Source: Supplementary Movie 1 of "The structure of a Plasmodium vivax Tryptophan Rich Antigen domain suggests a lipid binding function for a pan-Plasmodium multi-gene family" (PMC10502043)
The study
The authors make recombinant P. vivax TRAg proteins and test what they do with red blood cells, including reticulocytes (immature red blood cells). One test is flickering spectroscopy: a fast camera records the thermal fluctuations of the cell edge, a program traces the equatorial contour in each frame, and membrane tension and bending modulus are fitted from the fluctuations.

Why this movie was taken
It is the untreated control, human CD71+ reticulocytes without added protein; companion movies show cells with Pfs25 (negative control protein) or the C-terminal domain of the TRAg PVP01_0000100. Bright-field with a red filter, 60X oil objective, no fluorescent marker, single panel, 37 °C. Recordings were made at 514 frames per s, 0.8 ms exposure, for 20 s; how the file's frames map to real time is not stated. No clock or scale bar is visible. The supplement mentions contour detection, but no traced contour is evident in the first and last frames. The small dark round object is not identified.

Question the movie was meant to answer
How does the edge of an untreated reticulocyte fluctuate over time?

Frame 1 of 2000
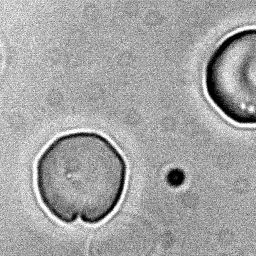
These are human CD71+ reticulocytes, young red cells that have lost their nucleus but still carry transferrin receptor. Their edge is a lipid bilayer tethered to a spectrin-actin network around haemoglobin-rich cytoplasm. In red cells generally, thermal motion keeps this soft composite undulating by tens of nanometres. In the usual fit, tension mainly restrains the long-wavelength undulations and bending stiffness the shorter ones (PMC6884832), so the edge's motion reports both; whether ATP also drives it is disputed (PMC3416845). Without added protein, these cells give the baseline against which a TRAg effect on deformability can be judged, a property that could matter when P. vivax invades.

One frame cannot show fluctuation, but it gives the starting shape. The one cell lying wholly in the field has a continuous, rounded, faceted rim broken by a narrow inward cleft, with a small refractile spot inside. The cleft is probably a membrane fold or invagination, plausible in a reticulocyte still shedding surface, though a stomatocyte-like deformation is also possible. Its neighbour, cut off by the field edge, has a thicker rim, shading that suggests a central dimple, two nearly straight flanks on either side of a rounded end, and two refractile granules, perhaps residual organelles or vesicles. A very faint line beside the cleft may belong to a pale, haemoglobin-poor ghost. The dark round body between the cells sits at the same place in the companion recordings, so it is a speck in the optics, not a particle or parasite.

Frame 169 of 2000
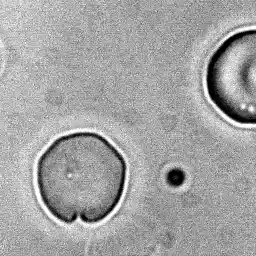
Both reticulocytes hold their overall shape, but the neighbour's rounded end, between its two flanks, already flexes. It is well rounded until a little past midway, then flattens, and by the end it has sunk inward by roughly 1% of the cell's width. A smooth change over so long a stretch fits a long-wavelength undulation of the membrane on its spectrin support, probably thermal, though it has not yet been seen to reverse. The free flank away from the granules bends only briefly and shallowly.

In the whole cell, the flat facet on the side facing the neighbour becomes a little more curved and then straightens again. That is a small undulation about a fixed mean contour, hard to see by eye. With no rotation evident, the elastic spectrin network is probably holding the mean shape while thermal motion perturbs it.

The cleft stays open at the same point on the rim, which argues against a passing fluctuation and favours a stable fold or invagination; it does not show whether vesicle shedding is involved. The refractile spot and the neighbour's paired granules also keep their places. They are probably tethered or confined, since free granules this small should wander, although the real time elapsed is uncertain.

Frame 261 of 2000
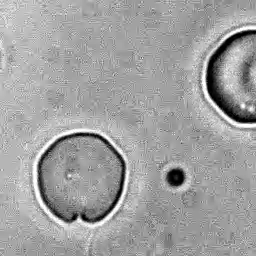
The neighbouring reticulocyte's dented end refills while the rim beside it bends in, so the undulation involves adjoining stretches rather than one fixed spot. The end is deepest just after the start and recovers more than half its depth, which makes it a reversible displacement. Meanwhile the free flank away from the granules goes from gently rounded to straight, shows a shallow inward bend late in the interval, and is easing by the end. Smooth changes over long stretches of rim fit long-wavelength undulations, the kind restrained mainly by tension and by the shear elasticity of the spectrin network. Passing thermal motion is the simplest cause; any contribution from ATP-dependent skeletal remodelling cannot be separated in these images. Whether the flank returns fully will help distinguish an undulation from a lasting deformation.

The granule-side flank, nearly straight from the start, straightens a little more. In the whole cell, the faceted outline and the cleft persist, and edge motion is small. The granules and refractile spot stay put, so the neighbour's bends are not explained by rotation.

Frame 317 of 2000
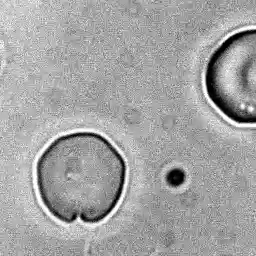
The neighbouring reticulocyte's bend relaxes and then returns, which marks it as a reversible undulation rather than a lasting deformation and answers the question left open last time. The free flank away from the granules fills back out early, then dips inward again from about midway and is still nearly straight at the end. This reversal is expected if the spectrin network and membrane tension pull the rim back while thermal motion keeps displacing it. The repeated bending of the same stretch suggests that it is locally more compliant or already flatter at rest, but two dips are too few to show this. The granule-side flank stays straight, and the shoulder between it and the rounded end grows a little sharper.

The whole reticulocyte now shows its own first clear bend. The facet facing the neighbour flattens by about 0.3% of the cell's width before midway and returns by the end, another small reversible undulation, while the cleft holds still. Its refractile spot varies in sharpness but not place, probably through compression. The neighbour's granules stay put, so the cell is not rotating.

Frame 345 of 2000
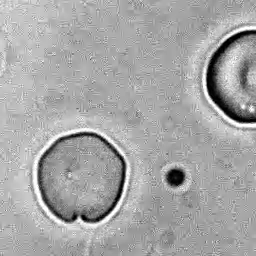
The whole reticulocyte now bends on a second stretch, the rim opposite the cleft. This stretch starts as a broad, gentle arc. One side of it then straightens into a slanting facet about midway and has begun to ease by the end, while the crest looks slightly shifted along the rim. The cleft and the flanks beside it hold their shape, so the membrane is bending locally rather than the cell turning. A low, smooth change like this fits a long-wavelength undulation that the spectrin network and tension keep small. It is slight to the eye and only partly reversed so far, so a slow shape change remains possible.

The neighbour's free flank eases outward from its dip toward its usual, mildly flattened curve, so that bend too is relaxing. Its granule-side flank stays straight, and its granules keep their places. The whole cell's refractile spot looks fainter and more compact but has not moved; compression may account for that.

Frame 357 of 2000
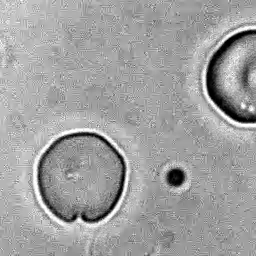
The whole reticulocyte's small bend now relaxes, which makes it a reversible undulation and weakens the slow-shape-change alternative left open last time. The rim opposite the cleft loses its slanting facet and fills back out to a broad, slightly flat-topped arc, while the cleft and the flanks beside it hold still. Both reticulocytes therefore show local edge movements that return toward a resting contour, probably because membrane tension and the elastic spectrin network oppose thermal displacement. This cell's movement remains hard to see by eye.

The neighbour's free flank straightens again, with a faint inward bend midway that softens but leaves the rim flattened. Recurrence on the same stretch modestly favours a flatter resting shape or locally softer membrane there, without separating the two. The neighbour's granules keep their places. The whole cell's refractile spot looks more elongated because a dimmer point lies beside the bright one, so this is a close pair that stays at its site rather than one particle moving.

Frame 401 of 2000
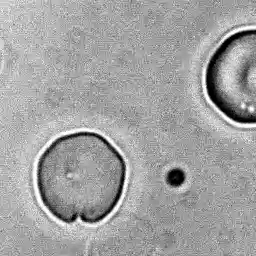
Both reticulocytes keep undulating along stretches of rim that have moved before. The neighbour's free flank starts straight with a faint inward bend and fills out over the interval, ending as a smooth, rounded curve. Its granule-side flank stays straight, with a sharp shoulder where it meets the rounded end. That shoulder has sharpened gradually over many frames while the free flank has bent and recovered more than once, so the rim seems to carry a slower motion on one side and a faster one on the other. Both are coupled through tension and the shear elasticity of the spectrin network, which weakens the idea that one unusually soft patch explains the motion.

In the whole reticulocyte, the rim opposite the cleft goes from flat-topped back to a slanting facet. A second excursion there supports repeated undulation about a resting contour over slow shape change. The cleft keeps its place, and slight changes at its mouth are too small to interpret. The granules and refractile spot also stay in place, so rotation does not explain these bends.

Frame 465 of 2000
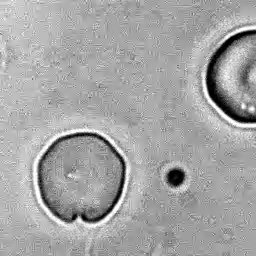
The neighbouring reticulocyte's two flanks bend in opposite senses, which suggests long-wavelength motion shared along one elastic rim. Its free flank starts rounded, dips shallowly inward a little before midway, then bulges out more than at any time so far and eases slightly by the end. As it bulges, the granule-side flank reaches its straightest and the shoulder between that flank and the rounded end its sharpest. Tension and the nearly fixed enclosed volume could couple the two, so that one part fills as another flattens, though a single coincidence does not prove it. The granule-side shoulder has been sharpening slowly; it could be a slow mode that has not yet relaxed, or a small shift in the resting contour that the spectrin network is holding. Only a later return to a rounder curve would favour the first.

The whole reticulocyte's rim opposite the cleft broadens again into a flatter top between two shoulders, within its earlier range. Its cleft and refractile pair, and the neighbour's granules, keep their places, so neither cell is visibly turning.

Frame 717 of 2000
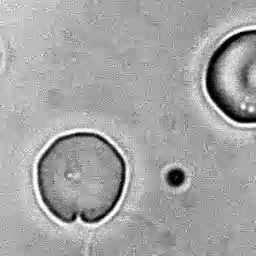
The whole reticulocyte makes its slowest movement so far: the facet facing the neighbour gradually bulges outward. It is nearly straight at the start and curves more over the interval, with smaller ups and downs on the way. It ends about 0.3 to 0.5% of the cell's width farther out, while the corner beside it softens. Such a slow, smooth change could be a long-wavelength undulation that relaxes slowly against viscous drag, or a drift in resting shape; it has not yet reversed. The rim opposite the cleft varies within its earlier range.

The neighbour's granule-side shoulder relaxes before midway, and the flank then curves more before straightening again by the end. This return favours a slow mode over a lasting shift in the resting contour. Its free flank straightens with a faint inward bend twice, in the first half and again near the end, and recovers each time, as expected if the elastic skeleton and tension repeatedly restore a displaced rim. The cleft persists, and the granules and refractile pair keep their sites, so the cells are not turning. None of this separates thermal from ATP-dependent motion.

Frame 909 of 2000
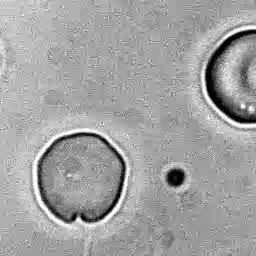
The whole reticulocyte's slow bulge now reverses, which makes it a reversible undulation rather than a lasting change of shape. The facet facing the neighbour is most curved at the start, straightens through the middle of the interval, and overshoots to its flattest late on before easing slightly. It moves inward by about half a percent of the cell's width, and the corner where it meets the side of the cell becomes crisp as it does so. This is the largest and slowest excursion of this cell so far. Membrane tension and spectrin shear elasticity probably couple neighbouring stretches, so a long-wavelength mode can flatten one part while sharpening the next. The cleft keeps its place and depth.

The neighbour's free flank rounds, straightens about midway, then rounds again. Its granule-side flank curves, straightens past midway, and ends more curved than at any time so far. That weakens the idea of a fixed flat contour there and favours slow undulation about a flatter-than-average one. The granules and refractile pair hold their sites, so rotation does not explain these movements.

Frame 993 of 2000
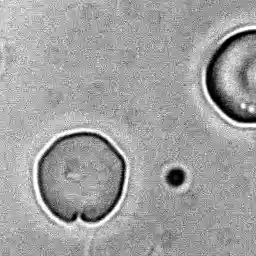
The neighbouring reticulocyte goes through another complete undulation. Its free flank starts rounded, straightens, dips shallowly inward a little past midway, then eases back to a gently flattened curve. Its granule-side flank does the reverse of holding straight: it is at its most curved early in the interval and then straightens partway, while the shoulder beside it becomes soft. The two stretches are not moving in step; this fits several modes superimposed on one elastic, spectrin-supported rim. The granule-side motion is the slower of the two, so the flank seems to be relaxing slowly about a flattened resting contour rather than sitting fixed.

In the whole reticulocyte, the facet facing the neighbour stays rather flat with small ups and downs, and its corner stays fairly crisp. It has come back to about the flatness it had early in the recording, so this looks like the resting shape rather than a new one. The cleft, granules and refractile pair keep their sites, so neither cell is visibly turning.

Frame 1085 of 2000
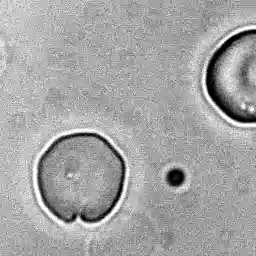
The neighbouring reticulocyte's free flank begins another bend. It stays gently rounded at first, straightens past midway, and ends nearly straight with a shallow inward bend that has not yet relaxed. It repeats the same motion on the same stretch, as a long-wavelength undulation would if membrane tension and spectrin elasticity restore it slowly against viscous drag. The granule-side flank curves a little more early on and then settles to its usual, flatter shape, which again points to slow undulation about a flattened resting contour.

In the whole reticulocyte, the facet facing the neighbour reaches a flat extreme about midway and then curves slightly again, and the corner at its end softens late in the interval. Straightening and relaxing together, they behave as one local undulation riding on a faceted resting shape. The rim opposite the cleft becomes slightly flatter, within its earlier range. The cleft persists at the same place and width, and the granules and refractile pair hold their sites.

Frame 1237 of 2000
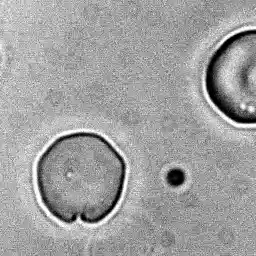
The whole reticulocyte's edge carries a shallow bend that moves along the rim. Before midway, the rim opposite the cleft sinks by about 0.3% of the cell's width, and over the next few tens of frames the dip shifts around the flank turned away from the neighbour and fades. This is too faint to follow by eye in single frames. A dip that shifts along the edge is expected when several long-wavelength modes overlap with different phases, so it need not be an actively driven wave. The facet facing the neighbour later flattens and its corner sharpens again, so the corner's earlier softening was a fluctuation.

The neighbouring reticulocyte's free flank rounds out in the first half, bends shallowly inward past midway, partly recovers, and ends displaced inward and nearly straight with a faint bend. The granule-side flank curves slightly more and then returns to its usual flatness, while its far shoulder is crisper by the close. These are further undulations about the resting contour. The cleft persists, and the granules and refractile pair hold their sites, so neither cell is visibly turning.

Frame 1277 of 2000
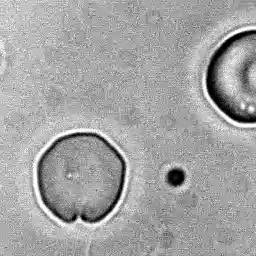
The neighbouring reticulocyte's free flank recovers from an inward displacement, and its other flank relaxes with it. The whole free flank lies inward early in the interval by most of a percent of the cell's width, then fills out again to a mildly flattened curve. The granule-side flank becomes somewhat more curved, and its far shoulder, which had sharpened, softens about midway and stays rounder. That makes the recent sharpening a reversible fluctuation rather than a step toward a new shape. Both changes fit undulations about a flattened resting contour, restored by spectrin elasticity and membrane tension.

In the whole reticulocyte, the facet facing the neighbour stays flat, with a crisp corner at the side of the cell, and the rim opposite the cleft shows no change beyond its earlier range. The facet, cleft, granules and refractile pair all persist in place, so an unchanged resting shape still underlies the flicker.

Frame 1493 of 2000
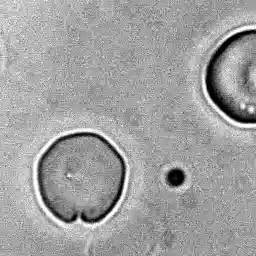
The whole reticulocyte repeats the slow bulge of its facet facing the neighbour. The facet is flattest near the start, curves outward past midway by about half a percent of the cell's width, flattens again, and ends somewhat curved, while the corner at its end softens steadily. A second rise and fall on the same stretch supports a slow, long-wavelength undulation about a faceted resting shape, probably thermal bending restored by tension and the spectrin network against viscous drag. The flat top opposite the cleft ends as a gentler arc.

The neighbour's free flank stays mildly flattened at first, with brief shallow inward bends, and rounds out somewhat toward the end. Its granule-side flank loses the extra curvature it began with and becomes fairly straight again. The lower amplitude of this cell here does not imply a stiffer membrane, because thermal undulations vary by chance. The cleft, granules and refractile pair keep their places, so neither cell is visibly turning.

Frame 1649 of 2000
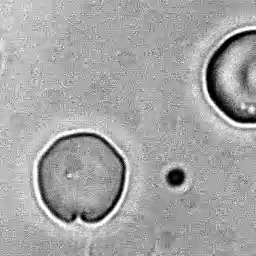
The neighbouring reticulocyte's two flanks again bend in opposite senses. Its free flank rounds out and stays rounded through most of the interval, with no clear inward bend, and only flattens again toward the end. Early on, while the free flank is filling, the granule-side flank reaches its straightest and then curves back to its usual shape; the rounded end bulges at the same time. This is the second time one flank has flattened as the other filled, which modestly favours motion shared along one elastic, spectrin-supported rim, though two coincidences are not proof. The rim returns each time, so thermal bending opposed by tension, spectrin elasticity and viscous drag remains the simplest reading.

In the whole reticulocyte, the facet facing the neighbour straightens again and meets the side of the cell at a crisper corner, undoing the curving noted last time. The rim opposite the cleft becomes slightly more rounded late on. The cleft, refractile pair and granules keep their sites, so the resting shapes persist without visible rotation.

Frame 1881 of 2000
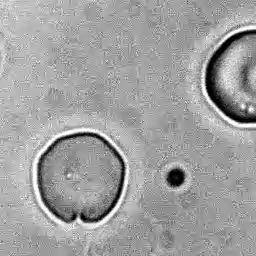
The neighbouring reticulocyte goes through one of its deepest bends and recovers quickly. Its free flank stays flattened in the first half, with shallow inward bends, then dips to its most inward-bent shape so far a little past midway. It springs back to a rounded curve within a few tens of frames, moving about 1% of the cell's width, and straightens again with a faint inward bend near the end. The swift, complete return on the stretch that has bent so often is strong evidence for reversible undulation about a flattened resting contour, with tension and the spectrin network as the likely restoring elements. The granule-side flank varies only mildly meanwhile.

In the whole reticulocyte, the facet facing the neighbour curves a little, flattens about when the neighbour's dip is deepest, and ends more curved. The corner beside it softens in the second half and then recovers. The match in timing is probably chance, since the cells do not visibly touch. The cleft, granules and refractile pair persist, so the baseline remains flicker around stable shapes.

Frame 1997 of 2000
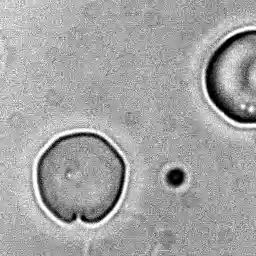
Both reticulocytes end the recording flickering about the same faceted contours they started with. The neighbour's free flank begins straight, rounds out, flattens again with a faint inward bend around midway, then fills out to a smooth curve by the end. This is another reversible undulation, probably thermal bending restored by membrane tension and spectrin elasticity. Its granule-side flank straightens a little by midway and ends more curved, with a softer shoulder. It has flattened and relaxed in this way several times, which fits a slow mode about a flattened resting contour.

In the whole reticulocyte, the facet facing the neighbour straightens late in the interval and then eases, while the corner beside it becomes slightly softer. The persistent cleft, refractile pair and granules show stable architecture without visible rotation. Tension and bending modulus still require a calibrated contour spectrum, and ATP-dependent motion cannot be separated here.

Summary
A reticulocyte's edge is a lipid bilayer tethered to an elastic spectrin-actin skeleton. In red cells generally, thermal motion displaces this edge, while tension, bending stiffness and shear elasticity restore it; whether ATP also drives the motion is disputed (PMC3416845). Here, both untreated cells fluctuated around stable, faceted shapes from frame 1 to 1997. The neighbouring cell moved most: its rounded end sank by about 1% of the cell's width by frame 173 and then recovered, and its free flank dipped inward near frames 233, 305, 961 and 1785, refilling each time. Its granule-side flank was nearly straight from the start. It flattened further by 453, was most curved near 921, was straight again at 1541, and relaxed each time. The whole cell moved less, but clearly: its facet facing the neighbour bulged slowly from about frame 469 to 729, was flattest by 877, and bulged again near 1401. The cleft, refractile pair and granules kept their places, so neither cell visibly turned. Real elapsed times are unknown because the file's frame timing is not stated.

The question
The movie answers this partly. The edge of an untreated reticulocyte makes small, local, reversible bends around a steady contour, without progressive deformation. The neighbour shows this best in frames 97–261, 909–993 and 1741–1821, and the whole cell in frames 261–317 and 469–909. The traced edge varies by about 0.2% of the cell's width in the whole cell and nearly 0.3% in the neighbour (which also drifts slightly), three or more times the imaging noise. If the cells are 7–8 µm wide, that is roughly 15–25 nm, in the range expected for red cells. The free flank's dips come and go within tens of frames, while the granule-side flank and the whole cell's facet shift over hundreds, consistent with overlapping modes. Without scale or timing, the movie gives no calibrated spectrum, tension or bending modulus, and cannot separate thermal from ATP-dependent motion. It supplies a baseline from two cells, one cut off by the field edge, and alone shows no TRAg effect.

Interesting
The whole cell's cleft persists from frame 1 to 1997, shifting by less than half a percent of the cell's width. It could be a stable fold, an invagination linked to reticulocyte maturation, or a stomatocyte-like deformation. A very faint round outline, perhaps a haemoglobin-poor ghost, lies beside it, so contact with another membrane is also possible. I am confident that the cleft persists, but not of its cause. Membrane and spectrin labelling, with three-dimensional imaging over hours, would test this.

The whole cell's refractile pair and the neighbour's paired granules keep their sites. They could be residual organelles or vesicles tethered to the skeleton or confined by the cell's shape. Their stable position is clear; tethering is a guess. Organelle or vesicle labels and particle tracking, before and after skeletal disruption, would test it.

Both cells rest as rounded polygons, and the largest bends fall on or beside their flatter stretches. The neighbour's free flank flickers quickly while its granule-side flank changes more slowly, and twice one filled as the other flattened. Stiffness or resting curvature may vary around the rim, or the flanks may share one long mode. The contrast in speed is moderately convincing; the link between the flanks is not. Angle-resolved contour spectra from whole cells, compared with local spectrin density and repeated after ATP depletion, would help separate local mechanics from active motion.

